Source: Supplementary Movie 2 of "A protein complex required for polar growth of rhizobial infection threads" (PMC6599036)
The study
The authors study how rhizobia enter root hairs of the legume Medicago truncatula through infection threads, tubular plant-made structures that carry the bacteria along inside the cell. They ask what the plant protein VAPYRIN (VPY), which is needed for infection, does in this process, using mutants, protein interaction tests and live imaging.

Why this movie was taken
It is part of the description of where VPY is in living root hairs during infection. Roots carry VPY fused to GFP (green), expressed from the VPY promoter; the plant background (A17 wild type or the sunn-2 mutant, which has many infections but normal threads) is not stated for this movie. The roots were inoculated with CFP-labelled Sinorhizobium meliloti (magenta). The field includes a root hair hosting an elongating infection thread. Single merged panel; each frame is a confocal z-projection of a stack encompassing the thread. 39 images over 10 min, about 15 s apart; playback 150x real time. No scale bar or clock is visible in the frames seen.

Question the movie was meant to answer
Where is VPY-GFP in a root hair undergoing infection, and does its distribution change over minutes?

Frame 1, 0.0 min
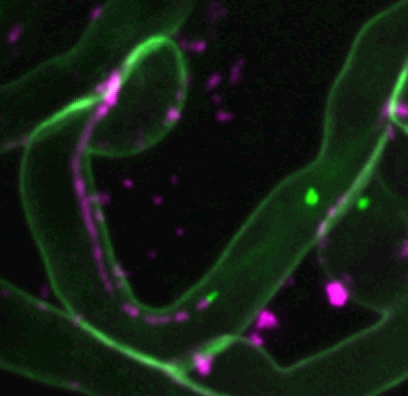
Infection by *Sinorhizobium meliloti* requires the *Medicago* root hair to build a tunnel through itself. From other work, the hair curls around bacteria and encloses a microcolony. Plasma membrane and wall then invaginate into an infection thread, in which bacteria divide in files while the plant delivers membrane and wall material to the growing tip, guided by cytoskeleton and the nucleus ahead. VPY has an N-terminal MSP domain and ankyrin repeats, suggesting a scaffold for protein or membrane interactions. The movie asks where VPY-GFP sits and whether it redistributes over minutes.

Infection here is well past entry: CFP-labelled bacteria are massed at the curled tip, and a file of them runs down the shaft and around its bend, continuous at first, then broken into short segments. VPY-GFP forms a cap just ahead of the leading bacterium and nearly as long as it, as expected for a protein working at the thread's growing end, and little marks the thread behind it. A larger, compact VPY-GFP body lies farther ahead in the same hair, unattached to bacteria. In other infected hairs VPY marks both the thread tip and puncta beside the nucleus (PMC9991063), so this is probably a perinuclear focus, although no nuclear marker shows it here. Another body lies across the boundary, probably in an adjacent cell. Diffuse signal fills the cytoplasm ahead of the thread; the bright cell outlines may be partly wall autofluorescence. One frame cannot show whether the thread is elongating or the VPY bodies move.

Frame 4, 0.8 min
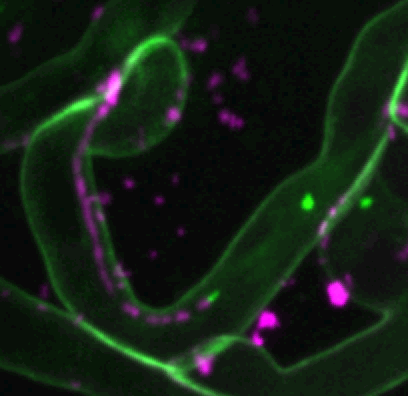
The large VPY-GFP body ahead of the infection thread is mobile. It creeps back toward the thread tip in small steps of the same sign, covering about half its own width in 45 s and keeping its compact shape. The hair walls and the thread shift only slightly, and in a different direction, so sample drift does not account for this. The motion is far slower than the vesicle streaming known from other root hairs, so the body is probably not carried freely by the flow. It may be held in the cytoplasm ahead of the thread or associated with a slowly moving organelle, most likely the nucleus, but neither is labelled here. The body across the boundary barely moves beyond the drift.

At the growing end, VPY-GFP keeps its cap on the leading bacterium. The bacterium does not advance, but the cap's far edge edges ahead of it by about a seventh of a bacterial length, so the cap begins to lengthen. That is close to the limit of what can be resolved and could be VPY spreading over existing membrane or the first sign of tip growth. No VPY-GFP visibly passes between the body and the cap.

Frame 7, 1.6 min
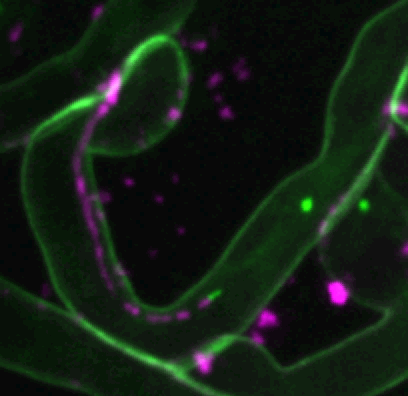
The infection thread keeps VPY-GFP concentrated at its growing end, but the patch is slowly being drawn out. The cap still sits directly on the leading bacterium, now as a narrower, slightly tapered streak whose far end has gained about another tenth of a bacterial length, while its peak dims by almost a fifth. The bacterium stays in place. VPY thus remains at the tip for over a minute and a half, either held there or steadily exchanged, while its distribution along the thread axis lengthens.

The large VPY-GFP body continues a short way toward the thread while looking rounder. The body across the boundary now shifts a similar distance in a similar direction and also rounds up. Cytoplasmic movement in both cells could do this, but a small focus change probably contributes, since several outside bacteria and the diffuse signal in the curl fade. This matched shift weakens the case for motion directed at the thread. The bodies stay compact and separate from the cap, with no visible transfer between them.

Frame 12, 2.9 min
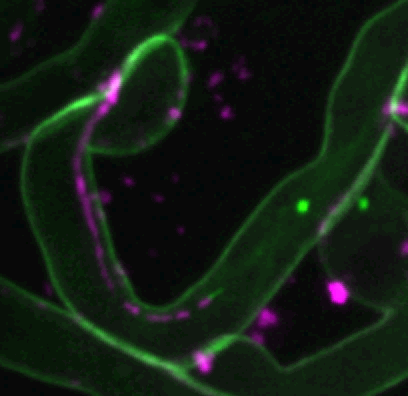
VPY-GFP at the growing end of the infection thread is no longer steady. The cap thins and dims progressively over this minute, leaving a fine, faint streak that still starts at the leading bacterium and reaches about as far ahead as before, perhaps slightly farther. The bacterium holds its place and brightness, and the surrounding cytoplasm is not clearly dimmer, so general bleaching is an unlikely explanation. VPY may be leaving the tip or spreading along it, although the cap could also be slipping between optical sections. This qualifies the earlier picture of stable retention.

The large VPY-GFP body keeps creeping toward the thread by about a third of its width, while the body across the boundary barely shifts, and in another direction. Their motions have separated, which restores the case for movement within this hair, probably with the cytoplasm or an unlabelled organelle. The body remains far from the cap, with no visible exchange, so the cap's loss cannot be traced to it.

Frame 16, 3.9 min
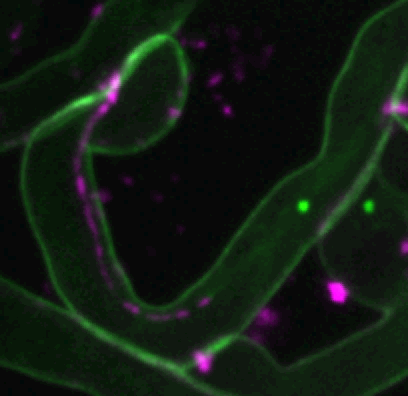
The infection thread has now lost almost all the visible VPY-GFP at its growing end. The fine streak fades gradually from its outer part back, leaving at most a trace on the leading bacterium, which stays in place. The large VPY-GFP body stays bright and the cytoplasm keeps its diffuse signal, so bleaching alone does not explain the loss. VPY may have dispersed from the tip into the cytoplasm, which would mean its tip association is transient. Some outside bacteria also dim, however, so the cap slipping out of the imaged depth remains possible. Without measurable advance of the bacterium, this cannot be tied to a growth pause.

The large VPY-GFP body has stopped creeping toward the thread, so its earlier motion was not sustained transport to the tip. The body across the boundary instead shifts about half its width away from this hair, mostly in the second half of the interval. This independent, stop-and-go movement probably reflects local cytoplasmic movement or tethering in each cell.

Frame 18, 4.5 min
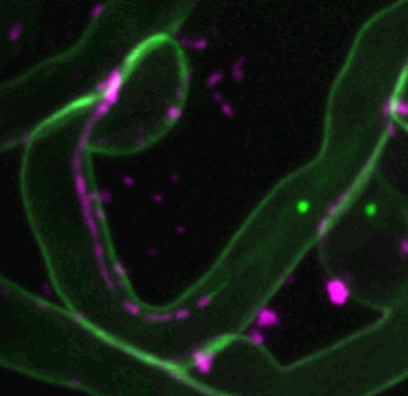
The growing end of the infection thread shows VPY-GFP again, so the protein had not been permanently lost from the tip. A faint streak returns first and then strengthens, running from the leading bacterium for nearly two bacterial lengths up the hair. Over the same half minute, *S. meliloti* outside the hair and along its wall sharpen and the file in the shaft looks more continuous, so the imaged depth has changed. That makes the earlier idea of VPY dispersing into the cytoplasm less likely: the cap probably slipped largely out of the optical sections.

Focus does not explain everything, however. The returned streak reaches about half a bacterial length farther than it did before it faded, and it carries less than half the signal the cap had at 2.1 min, when the outside bacteria were similarly sharp. VPY has therefore probably been redistributed into a longer, thinner line, along a bacteria-free thread end or the cytoplasm ahead of it, while the leading bacterium has not advanced. The large VPY-GFP body stays put, while the body in the neighbouring cell shifts by nearly half its width, again independently.

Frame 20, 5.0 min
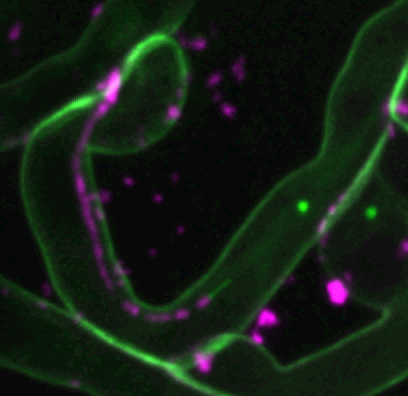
The infection thread again carries a clear VPY-GFP streak at its growing end. The streak is brightest at about 4.7 min and then thins a little into a straight, narrow line that starts at the leading bacterium, and its far end now reaches more than a third of a bacterial length farther up the hair. The bacterium itself stays in place, as do the hair walls, so VPY gains ground ahead of the bacteria without them following. If a bacterium is about 2 µm long, that gain is much faster than the 2–6 µm per hour estimated for bacteria moving along threads (PMC12961261). It may reflect VPY filling in along an existing bacteria-free thread end, a rapid step of tip growth, or partly a better-focused view. Bacteria along the far wall are still sharpening, so focus contributes to the brightening, but a brighter view alone need not carry the far end forward.

The large VPY-GFP body stays put and bright while the streak recovers, so it does not visibly supply the tip. The neighbouring cell's body slips about a third of its width toward that cell's interior and dims slightly, perhaps leaving the imaged depth.

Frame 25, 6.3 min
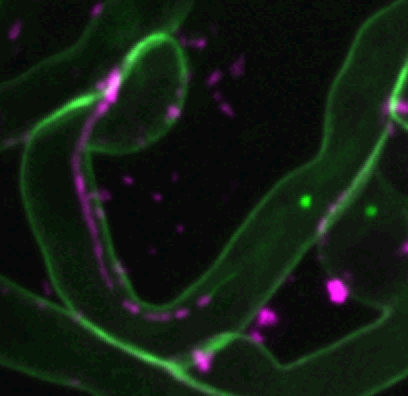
The growing end of the infection thread carries VPY-GFP farther ahead of the bacteria, while the leading *S. meliloti* stays in place. The streak's far end gains about half a bacterial length, most of it by 5.8 min, and the streak thins and fades as it lengthens. By 6.3 min it reaches nearly three bacterial lengths beyond the leading bacterium, in a slightly curved line. Outside bacteria stay sharp through most of the advance and dim only at the end, so the extension is not simply a focus effect, whereas the last fading may be.

VPY is probably being drawn out along a bacteria-free thread end or a cytoplasmic strand in front of it. In other work thread tips grow in rapid steps before bacteria follow, with a bacteria-free end of up to about 10 µm (PMC8146911), so a growth step would fit. The thread membrane and wall are unlabelled, though, so movement of VPY along a pre-existing structure would look the same.

The large VPY-GFP body reverses course, creeping up the hair away from the thread by nearly half its width from 5.5 min on. The neighbouring cell's body shows only the field's slight drift, so this movement belongs to this hair. The reversal argues further against delivery to the tip and fits a body shifting back and forth with local cytoplasm. It keeps its compact shape, with no visible exchange with the streak.

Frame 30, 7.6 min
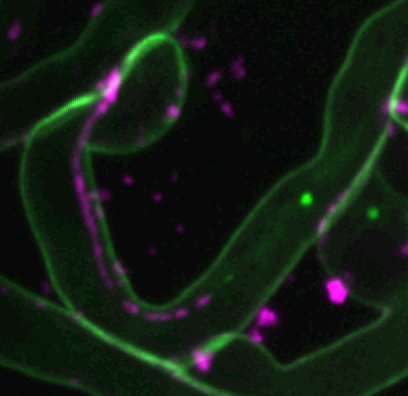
VPY-GFP gathers at the far end of the streak while the line back to the leading bacterium fades out. A bead forms near the streak's outer end by 6.8 min, still joined to the bacterium by a faint line, and brightens for about half a minute as that line thins and breaks. By 7.6 min little remains except the bead, about two bacterial lengths beyond the tip of the leading *S. meliloti*, which has not moved. The bead becomes clearly brighter than the same part of the streak was, so some VPY probably condenses there, but its gain is smaller than the loss along the line, so some is also dispersed or leaves the imaged depth. Most outside bacteria keep their brightness, so focus explains this less readily than the earlier fading.

The outer edge of the signal stops advancing and draws back by about a quarter of a bacterial length. VPY may be concentrating at the tip of a bacteria-free thread end. It may instead be collecting into a separate focus on the cytoplasm between thread and nucleus, where foci of its partners RPG and LIN occur in other work (PMC9991063).

The large VPY-GFP body edges farther from the thread by about a sixth of its width before 6.8 min, then rests. It also abruptly becomes longer and brighter at 6.6 min, perhaps as a second lobe enters the imaged depth. The neighbouring cell's body moves somewhat farther the opposite way, so local, cell-specific movement remains the better explanation.

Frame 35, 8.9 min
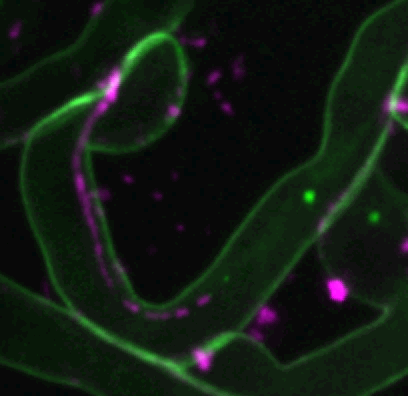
VPY-GFP ahead of the infection thread condenses into a small, compact punctum that moves on its own. A faint line still joins it to the leading *S. meliloti* at about 7.9 min and is then lost. Between 8.2 and 8.4 min the punctum jumps back toward the bacterium by about half a bacterial length and turns its long axis, then recovers about half of that by the end. It becomes smaller but not dimmer: its peak rises slightly even though several outside bacteria fade, so it is probably rounding up rather than disappearing. The bacterium stays in place.

A punctum fixed at an elongating thread tip should not shift backward, so this weakens the idea that it marks the very end of a rigid tube. It may sit on a cytoplasmic strand or a mobile membrane compartment near the tip, or be the retracted remnant of the earlier streak.

The large VPY-GFP body rests until about 8.2 min, then creeps up the hair, away from the thread, by roughly a third of its width. The neighbouring cell's body moves the other way, deeper into its cell, by about half its width. Both stay compact, which again fits local movement in each cell rather than delivery to the tip.

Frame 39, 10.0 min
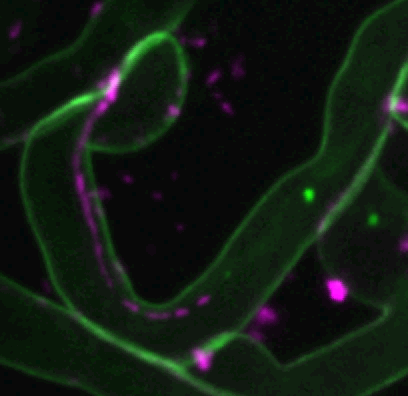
The punctum ahead of the infection thread shifts back and forth rather than advancing steadily. Early in this interval, the small VPY-GFP spot moves about a quarter of a bacterial length up the hair, away from the leading *S. meliloti*, regaining the rest of what it had lost. It then stays there and fades by about a third while the bacterium holds still. This back-and-forth fits a small mobile compartment or cytoplasmic strand better than a fixed thread tip, though such weak signal is hard to localise.

The large VPY-GFP body makes a slight early movement up the hair, then rests and becomes a little elongated. The neighbouring cell's body again creeps the other way, deeper into its cell.

Across ten minutes the bacteria do not advance, but the outer edge of the tip-associated VPY-GFP does. It moves nearly two bacterial lengths ahead by 6.3 min and ends about one and a half ahead, as a cap is drawn out into a streak and reduced to a dot. About nine tenths of the tip signal is lost, against roughly a third of that in each compact body, which dim about as much as the cytoplasm, as bleaching would predict. VPY therefore appears to occupy at least two pools here besides diffuse cytoplasmic signal: a changeable tip-associated pool and durable mobile bodies that never visibly join the thread.

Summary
The *Medicago* root hair carries *S. meliloti* inward through a plant-built infection thread, and VPY-GFP gathers mainly at that thread's growing end rather than along the bacterial file. At 0.0 min VPY forms a compact cap on the leading bacterium. The cap is progressively drawn out: it lengthens slightly by 1.6 min, thins to a streak by 2.9 min, nearly vanishes at 3.9 min as the focus shifts, and returns by 4.5 min as a longer, thinner line that reaches its greatest length at about 6.3 min. From 6.8 to 7.6 min a bead brightens at the far end while the line behind it fades. A small punctum remains to 10.0 min, shifting back and forth.

The leading bacterium never measurably advances. The outer edge of VPY moves nearly two bacterial lengths ahead of it by 6.3 min and ends about one and a half ahead. Part of this happens at steady focus, so it is probably a real redistribution. A large VPY body farther ahead, probably a perinuclear focus, creeps toward the thread until 2.9 min, rests, then returns nearly to its start. A body in the probable neighbouring cell moves independently, deeper into that cell.

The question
The movie largely answers it. VPY-GFP occupies three places: the growing end of the thread (clearest at 0.0 min), compact bodies apart from the bacteria (all frames shown), and the diffuse cytoplasm. In other infected hairs VPY marks thread tips and perinuclear puncta (PMC9991063), which matches the first two, but the nucleus is not visible here. Cell-outline signal may include wall autofluorescence. The distribution does change over minutes: cap at 0.0, streak at 2.9 and 4.5, bead at 7.6 and punctum at 10.0 min. The tip loses about nine tenths of its signal, while the bodies lose about a third, much like the bleaching cytoplasm. Focus causes much of the dip at 3.9 min but not the lengthening. The movie does not settle whether the tip changes reflect thread growth, VPY turnover or movement along a strand, because thread membrane and wall are unlabelled. It shows no visible transfer between bodies and tip, and location alone cannot establish VPY's function.

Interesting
1. VPY's front moves ahead while the leading bacterium stays still. Other work describes thread tips growing in rapid steps before bacteria follow (PMC8146911), so this may be such a step. If a bacterium is about 2 µm long, however, the front moves several times faster than the 2–6 µm per hour estimated for bacteria in threads (PMC12961261), and the punctum's backward jump near 8.4 min does not suit a rigid tube. VPY detaching along a strand is the main alternative. I am fairly confident of the motion, not of the cause. Imaging VPY with plasma-membrane and wall markers for an hour, at finer depth sampling, would test this.

2. The large body moves back and forth while staying compact, and the probable neighbour's body follows its own path. Companion imaging shows VPY dots shifting beside nuclei in uninfected hairs of inoculated roots, so such movement does not need a thread. Each body may be a VPY assembly tethered to the nucleus or local cytoskeleton. Nuclear markers, actin or microtubule inhibitors, and photobleaching would help. Photoconverting a body would show whether it feeds the tip.

3. The bacterial file is broken near its leading end, and its gaps barely change. Bacteria may enter new thread in separate groups, or some may lie outside the imaged depth. Confidence is moderate for the gaps, low for the cause. A thread-wall marker and longer tracking of bacterial division and movement would distinguish these.

